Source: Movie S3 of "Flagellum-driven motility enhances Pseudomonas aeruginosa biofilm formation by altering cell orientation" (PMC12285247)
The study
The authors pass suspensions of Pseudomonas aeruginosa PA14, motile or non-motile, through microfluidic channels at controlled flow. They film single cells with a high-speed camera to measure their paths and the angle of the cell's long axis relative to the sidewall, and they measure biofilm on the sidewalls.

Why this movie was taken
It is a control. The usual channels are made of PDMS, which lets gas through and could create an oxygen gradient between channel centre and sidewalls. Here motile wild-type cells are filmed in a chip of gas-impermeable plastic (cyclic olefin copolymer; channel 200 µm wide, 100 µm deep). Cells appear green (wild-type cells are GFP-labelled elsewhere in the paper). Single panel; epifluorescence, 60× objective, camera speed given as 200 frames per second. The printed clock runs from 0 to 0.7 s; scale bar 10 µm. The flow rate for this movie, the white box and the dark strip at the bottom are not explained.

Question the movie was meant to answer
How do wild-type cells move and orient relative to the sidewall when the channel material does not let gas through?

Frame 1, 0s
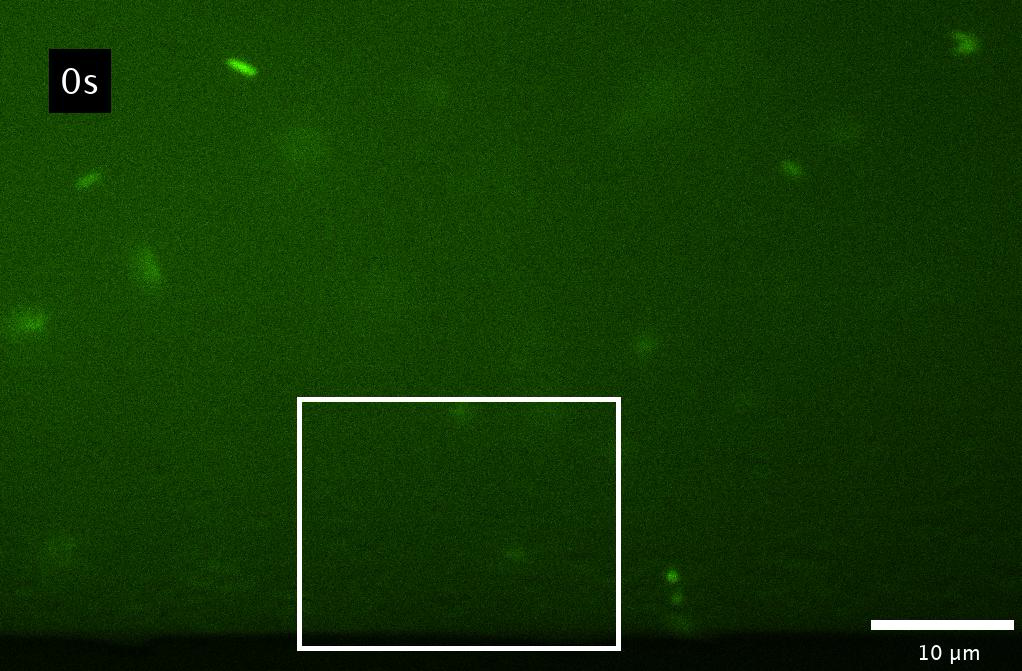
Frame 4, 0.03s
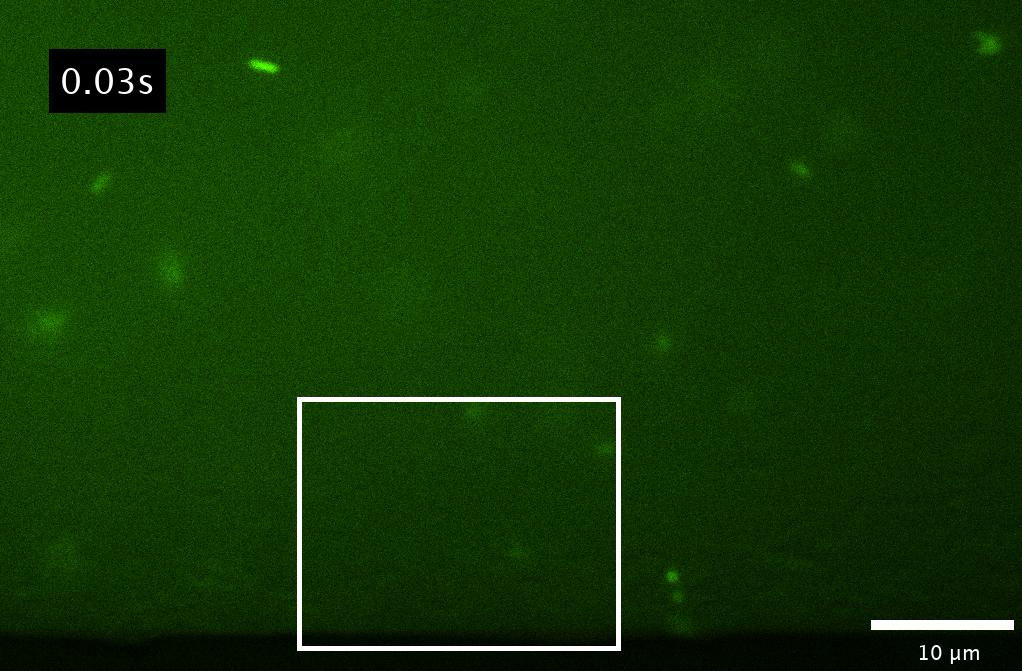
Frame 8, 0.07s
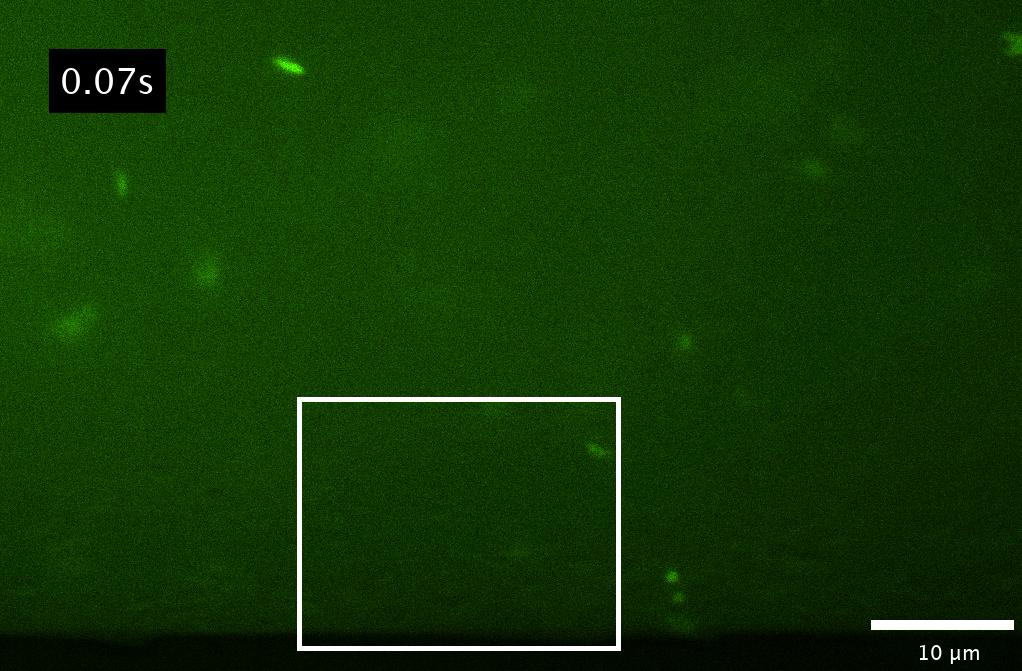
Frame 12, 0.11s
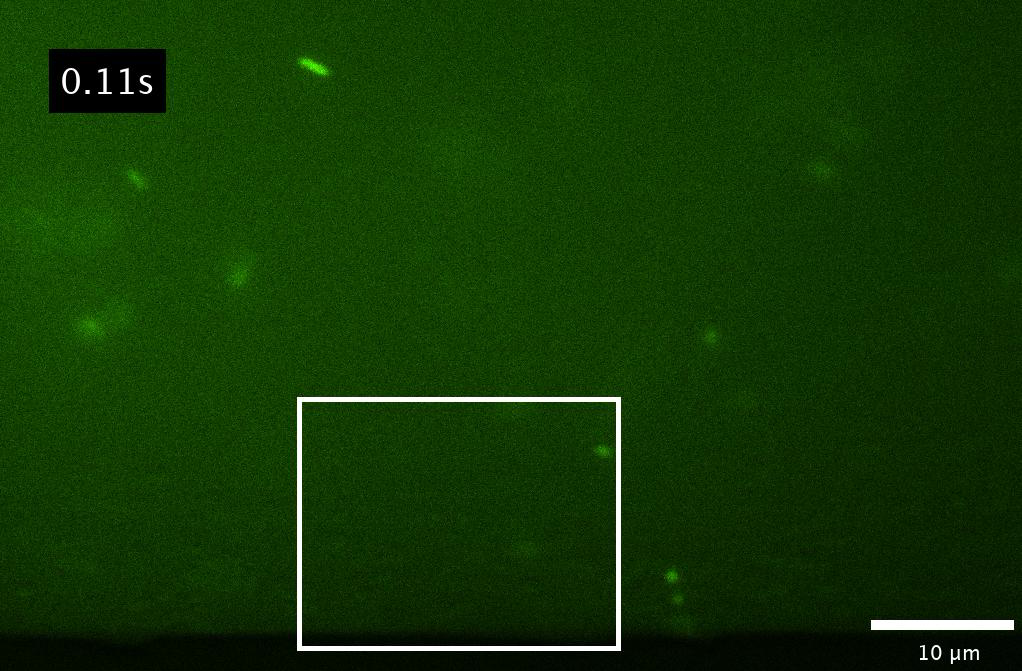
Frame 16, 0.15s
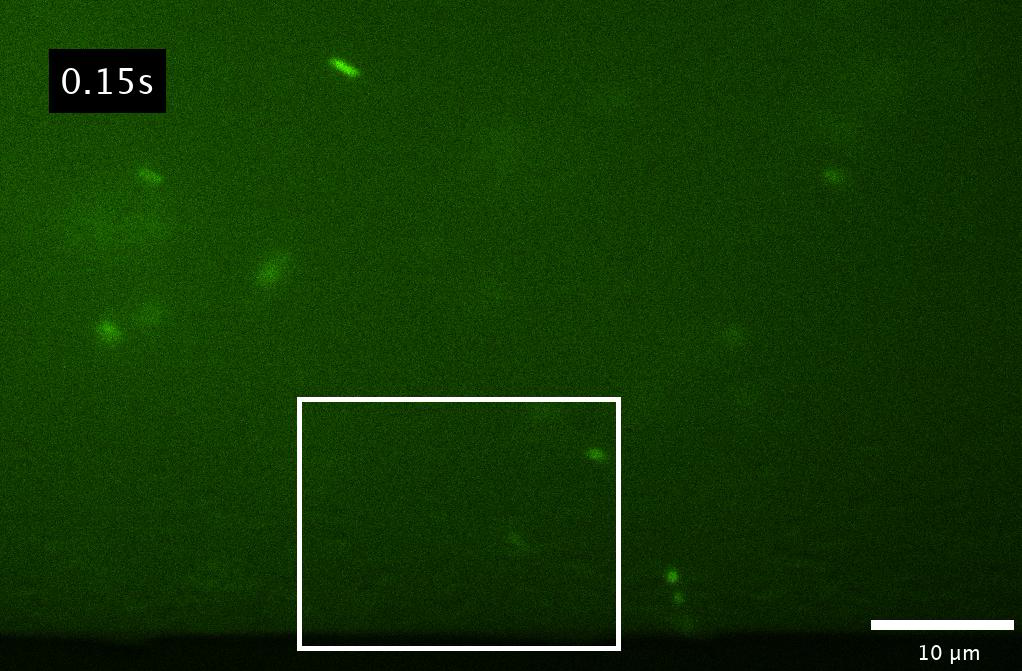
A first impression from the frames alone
Opposite-sense turns of drifting rods look like one passive kayaking (Jeffery) orbit in shear across the depth. Seen: the second rod turns from about 45° through perpendicular to the opposite tilt (frames 1-12). It lies near wall-parallel for about 0.2 s (roughly frames 22-38). It then goes back through the same tilts and through perpendicular the other way (frames 45-54). The brightest rod sits near one oblique tilt, flips through perpendicular in about 0.1-0.15 s (frames 17-35) with a shorter outline, then settles near the mirror-image tilt. Established: a rod in shear dwells near the flow direction and flips quickly. If its orbit lies about an axis parallel to the sidewall-normal, as for shear across the channel depth, successive flips look like turns of opposite sense in projection. Inference: this gives both senses, the dwell and the retraced path without active steering. It revises the notes' preference for active reorientation. The two flips about 0.42 s apart would imply depth shear of order 25-30 per second for a body aspect ratio of 3-4. That figure is rough and ignores the flagellum.

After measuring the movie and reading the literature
Drifting rod flips both ways without swimming
One drifting bacterium swings through the wall-perpendicular direction and then back while showing no sign of propelling itself along its body, a motion that noisy passive tumbling in flow can imitate, although the flow speed gradient needed was not measured and no flagellum-less cell was seen doing the same.

The first reader described the movie correctly, but the both-way flip rests on one cell. Rod B, 32 µm from the sidewall, turns from 28° to the flow through perpendicular at frame 7, lies near wall-parallel around frames 24-38, then swings back through perpendicular at frame 50 to about 45°. Rod A makes a single flip, looking shorter midway. A third resolved rod, C, does not flip.

What is missing comes first. Nobody measured the flow gradient across the depth. And none of three flagellum-less rods in Movie S2 makes a fast flip of 60° or more. One goes end-on and one swings slowly both ways, so non-motile cells do rotate out of plane, but they do not repeat rod B. A candidate in Movie S1 failed visual checking.

Are the rods steering? A cell swimming along its tilt would cross streamlines. Rods A, B and C drift toward or away from the wall at no more than 1.9 µm/s averaged over their tracks, like the three ΔfliC rods (at most 1.4), whereas the boxed swimmer moves wallward at 16.6 µm/s. So 3 of 3 rods show no visible propulsion. This does not exclude a brief flagellar kick at the flip.

What could turn them? Sidewall shear alone gives one sense; Brownian rotation is too slow. Shear across the depth gives both senses. Fitting B's angle gives a plausible body shape, aspect about 3.5, and shear of 26-28 per second. The 12 mPa legend and drift speed imply 21-22 per second, somewhat low: B's misfit is 22° at 20 per second and 12.7° only from 25. With rotational noise, 5-22% of simulated tracks flip both ways at 20-28 per second, and about a fifth of those dwell unevenly as B does. A clean closed orbit, as the reader proposed, rarely does this and fits poorly. B's length gives no support, and A's fit hardly constrains the shear.

I favour noisy passive rotation at about 60%, with active kicks and floor or flagellum contact as live rivals. If the camera really ran at 200 rather than 100 frames per second, the passive reading weakens.

The paper shows no angle traces and credits wide wild-type angles to active movement and angular diffusivity (all five figures viewed). Jeffery rotation of non-motile bacteria near walls is known. What remains is a caution for this movie: three tilted rods were not heading to the wall. The aligned ΔfliC population in Fig. 3c argues against extending this to the paper's main result. Filming ΔmotAB motCD cells in this chip at known height would decide.

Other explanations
1. Active reorientation (brief flagellar firing, flick, reversal): about 20%. For: wild type; boxed cell swims; no ΔfliC rod makes the fast flip. Against: no axial movement before or after flips in A or B.
2. Pivoting by floor contact or a trailing flagellum: about 14%. For: estimated height is about one body length; would explain uneven dwells; flagellum absent in ΔfliC. Against: forward drift continues through the flips.
3. In-plane (sidewall) shear alone: under 2%. One sense only; 0 simulated both-sense flips.
4. Rotational Brownian motion alone: about 3%. Both-sense flips 0.000 at 0.2 and 0.001 at 0.5 per s.
5. Tracking artefact: about 1%.
Timing: Methods say 200 fps, clock 100 fps. At 200 fps needed shear doubles but the duct value stays about 20 per s, which would count against the passive reading. The boxed cell's estimated swim speed, 45-50 µm/s (assuming 15-20 µm/s local drift), versus 58 µm/s in Fig. 4c, favours 100 fps but does not settle it.

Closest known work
Nearest: PMC5082759 (passages opened): E. coli near a surface in shear; Jeffery rotation can pass for a tumble; cites Kaya & Koser that non-motile E. coli near a wall follow Jeffery orbits. Same proposed mechanism; organism and view differ.
PMC6668461 (passages opened): oscillating orientation of swimming E. coli at surfaces from Jeffery and weathervane terms; says dead bacteria perform Jeffery orbits.
PMC13507449 (passages opened): P. putida, motile and paralysed, alignment in depth shear of 1.5-3 per s.
PMC5869621 (keyword search only, no match). PMC7820011 (abstract only): P. aeruginosa swimming near a vertical wall.
Left as new: only one wild-type P. aeruginosa rod doing this in a movie offered as evidence of wall-directed swimming.

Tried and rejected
Regression of velocity on body angle: weak (R² 0.03-0.35). Speed versus blur as a depth-shear gauge: speeds 19-79 µm/s at 26-32 µm, but NA not given and swimming contaminates it. Flux as depth cue: falls along uneven illumination. Automatic angles of round or defocused cells: not counted. S1 track: rejected after viewing. A's 42.4° misfit at 30 per s is out of line with its neighbours and is probably failed optimisation from six starts; not used.

